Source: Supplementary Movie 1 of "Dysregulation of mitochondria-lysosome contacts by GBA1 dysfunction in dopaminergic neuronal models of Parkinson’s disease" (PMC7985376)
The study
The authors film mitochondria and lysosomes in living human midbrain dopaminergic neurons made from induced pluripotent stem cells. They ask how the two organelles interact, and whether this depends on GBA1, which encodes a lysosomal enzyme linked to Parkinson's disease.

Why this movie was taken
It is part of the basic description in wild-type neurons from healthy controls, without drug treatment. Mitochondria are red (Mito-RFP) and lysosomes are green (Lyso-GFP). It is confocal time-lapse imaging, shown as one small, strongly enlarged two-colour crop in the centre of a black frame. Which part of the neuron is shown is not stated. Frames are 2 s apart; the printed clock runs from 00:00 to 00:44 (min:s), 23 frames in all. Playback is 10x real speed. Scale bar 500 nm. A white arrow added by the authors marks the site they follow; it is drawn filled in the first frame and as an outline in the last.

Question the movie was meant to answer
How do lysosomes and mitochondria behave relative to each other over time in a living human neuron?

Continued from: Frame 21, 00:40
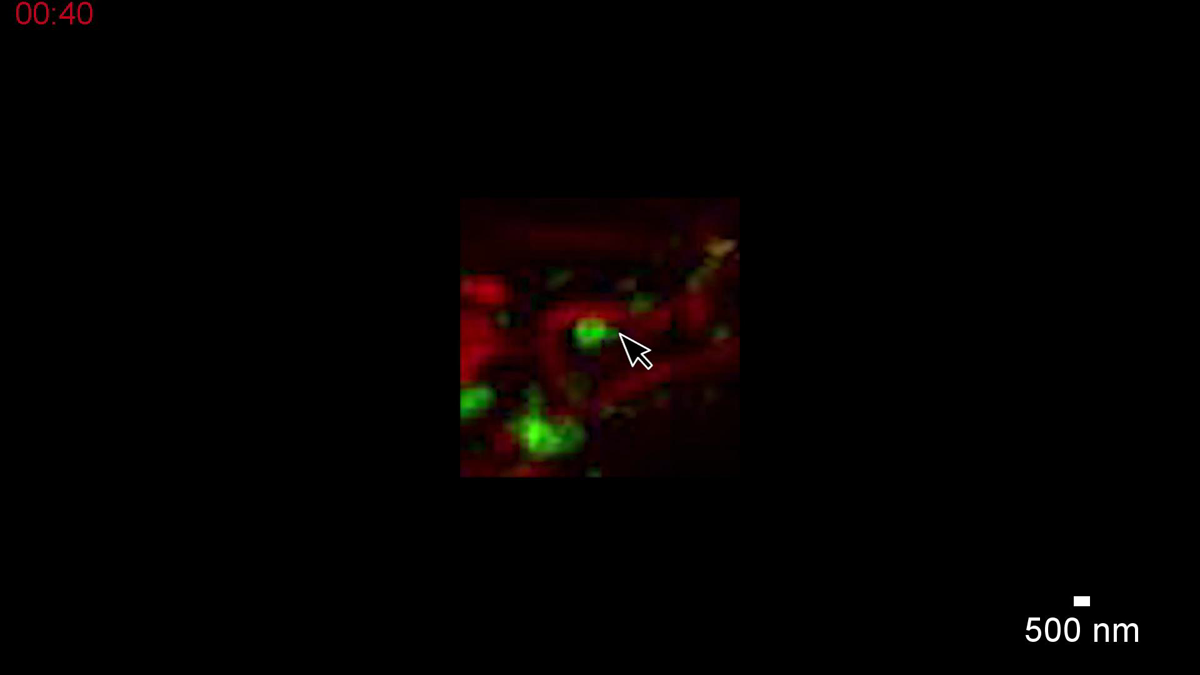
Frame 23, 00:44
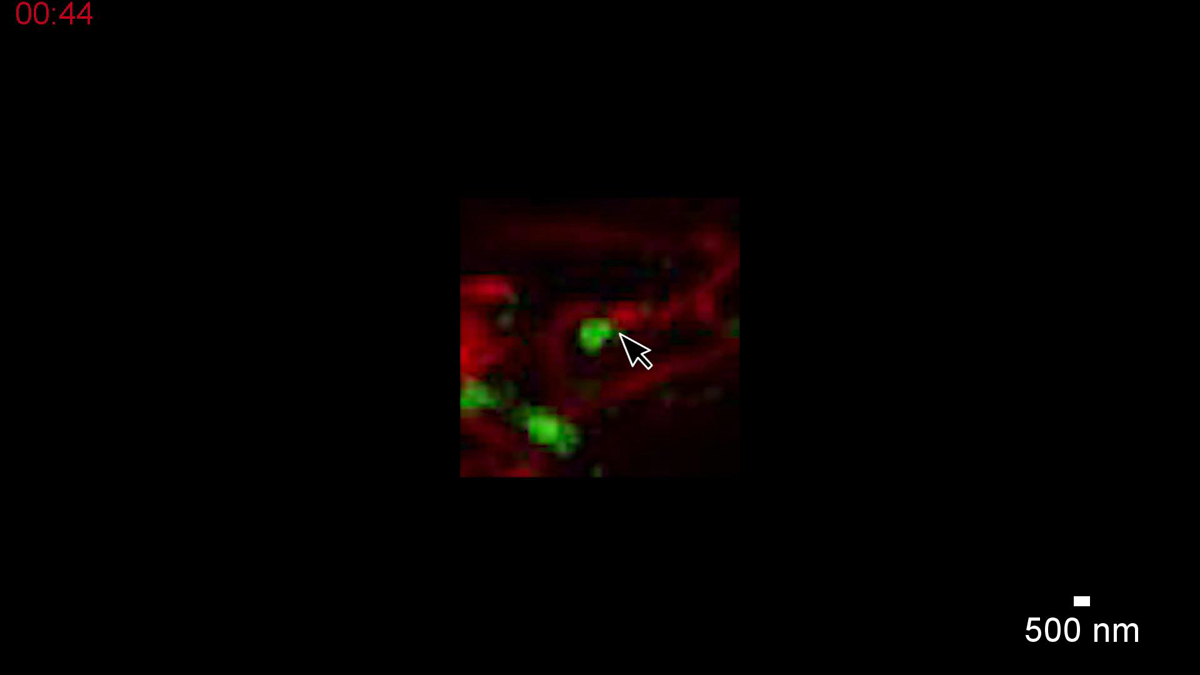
The arrowed lysosome is again beside its mitochondrion when the movie ends, but this is not one unbroken 44 s contact: close apposition lasted at least 26 s, loosened at 00:28-00:36, and returned as overlap from 00:38. The start of the first contact was not seen, and the authors' outlined arrow shows that they do not count the later overlap. The lysosome's creep has stopped: over these 4 s it changes from flattened to pear-shaped, with its upper end against the Mito-RFP arch, while its centre moves only about 0.1 µm. That fits a lysosome deforming or pivoting at a held point, though rotation or a focus change is possible. The arch is uneven but not clearly divided, its link to the curved neighbour is still present, and the lysosome has not been seen to fuse with or engulf it.

Small lysosomes outside the arch shift by 00:42 and are mostly gone by 00:44, and the large body loses its projection and narrows into an oblique form, so lysosomal traffic continues around the pair. This contrast is consistent with a tether that forms and releases in a healthy neuron, but confinement beside a nearly stationary mitochondrion remains possible. Without tether markers or GBA1-mutant cells, the movie cannot show RAB7 or glucocerebrosidase involvement.

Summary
In healthy human dopaminergic neurons, mitochondria and lysosomes share crowded cytoplasm. In other cells, RAB7-GTP promotes contacts between them, and TBC1D15, recruited by FIS1, promotes release (PMC12563939). Here the arrowed lysosome already lies against a mitochondrion at 00:00 and stays close through 00:26, sliding about half a micrometre along it after 00:16, while fainter lysosomes appear, streak and vanish nearby (00:14–00:24), probably carried by motors. At 00:28 it dims, jumps about half a micrometre, roughly 0.3 µm of it away from the mitochondrion, and trails a tail, although a narrow tip still meets the mitochondrion at 00:30. It is rounded and closer by 00:34, overlaps the arch again at 00:38–00:40 as it shifts along it, and is pear-shaped at 00:44.

The authors' arrow turns to an outline at 00:28. In other movies of the study outlines mark the pair before contact or after release, so they evidently score release here; the later overlap may be re-docking, or proximity without a tether. The mitochondrion barely moves, but from 00:32 its far end appears linked to a curved neighbour. I saw no clear fission, no proven fusion and no engulfment.

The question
The movie answers this partly. It shows one lysosome staying beside a mitochondrion for at least 26 s (00:00, 00:12, 00:24), far longer than its fainter neighbours keep their places, then loosening at 00:28–00:30 without either organelle being consumed. That fits a stable contact that is later released, by the authors' scoring. The gap is small and closes again in projection (00:40), so partial release, re-docking and simple proximity all remain possible. Contact formation was not seen, so its full duration is unknown. Confocal resolution cannot show a tether, the mitochondrion hardly moves, so joint movement is untested, and this single pair says nothing about dependence on GBA1.

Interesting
First, the mitochondrion curves around the lysosome (00:12, 00:34, 00:44). It could be shaped by the contact, or the lysosome could merely occupy an existing bend. The curve is fairly certain, its cause unknown; it outlasts the loosening at 00:28, which mildly favours an existing bend. Super-resolution volumes or electron tomography, with RAB7 or TBC1D15 perturbed, would test this.

Second, a streak extends from the large lysosome toward the arrowed one at 00:24, and a fainter one returns at 00:34–00:36. It could be a lysosomal tubule or small lysosomes reusing a microtubule. The recurrence is moderately sure, the identity unsure. Faster imaging with labelled microtubules and a lysosomal membrane marker, plus kinesin inhibition, would separate these.

Third, Mito-RFP links the arch's far end to a curved neighbour from 00:32 to 00:44, across a gap that was dark before, beside a small, faint lysosome often seen there (00:00, 00:12, 00:34). A mitochondrion may have extended or fused, or a segment may have come into focus, as another faint mitochondrion did at 00:36. The link is fairly sure, its meaning unsure. Photoactivated matrix GFP would show whether contents mix, and image stacks would test focus.

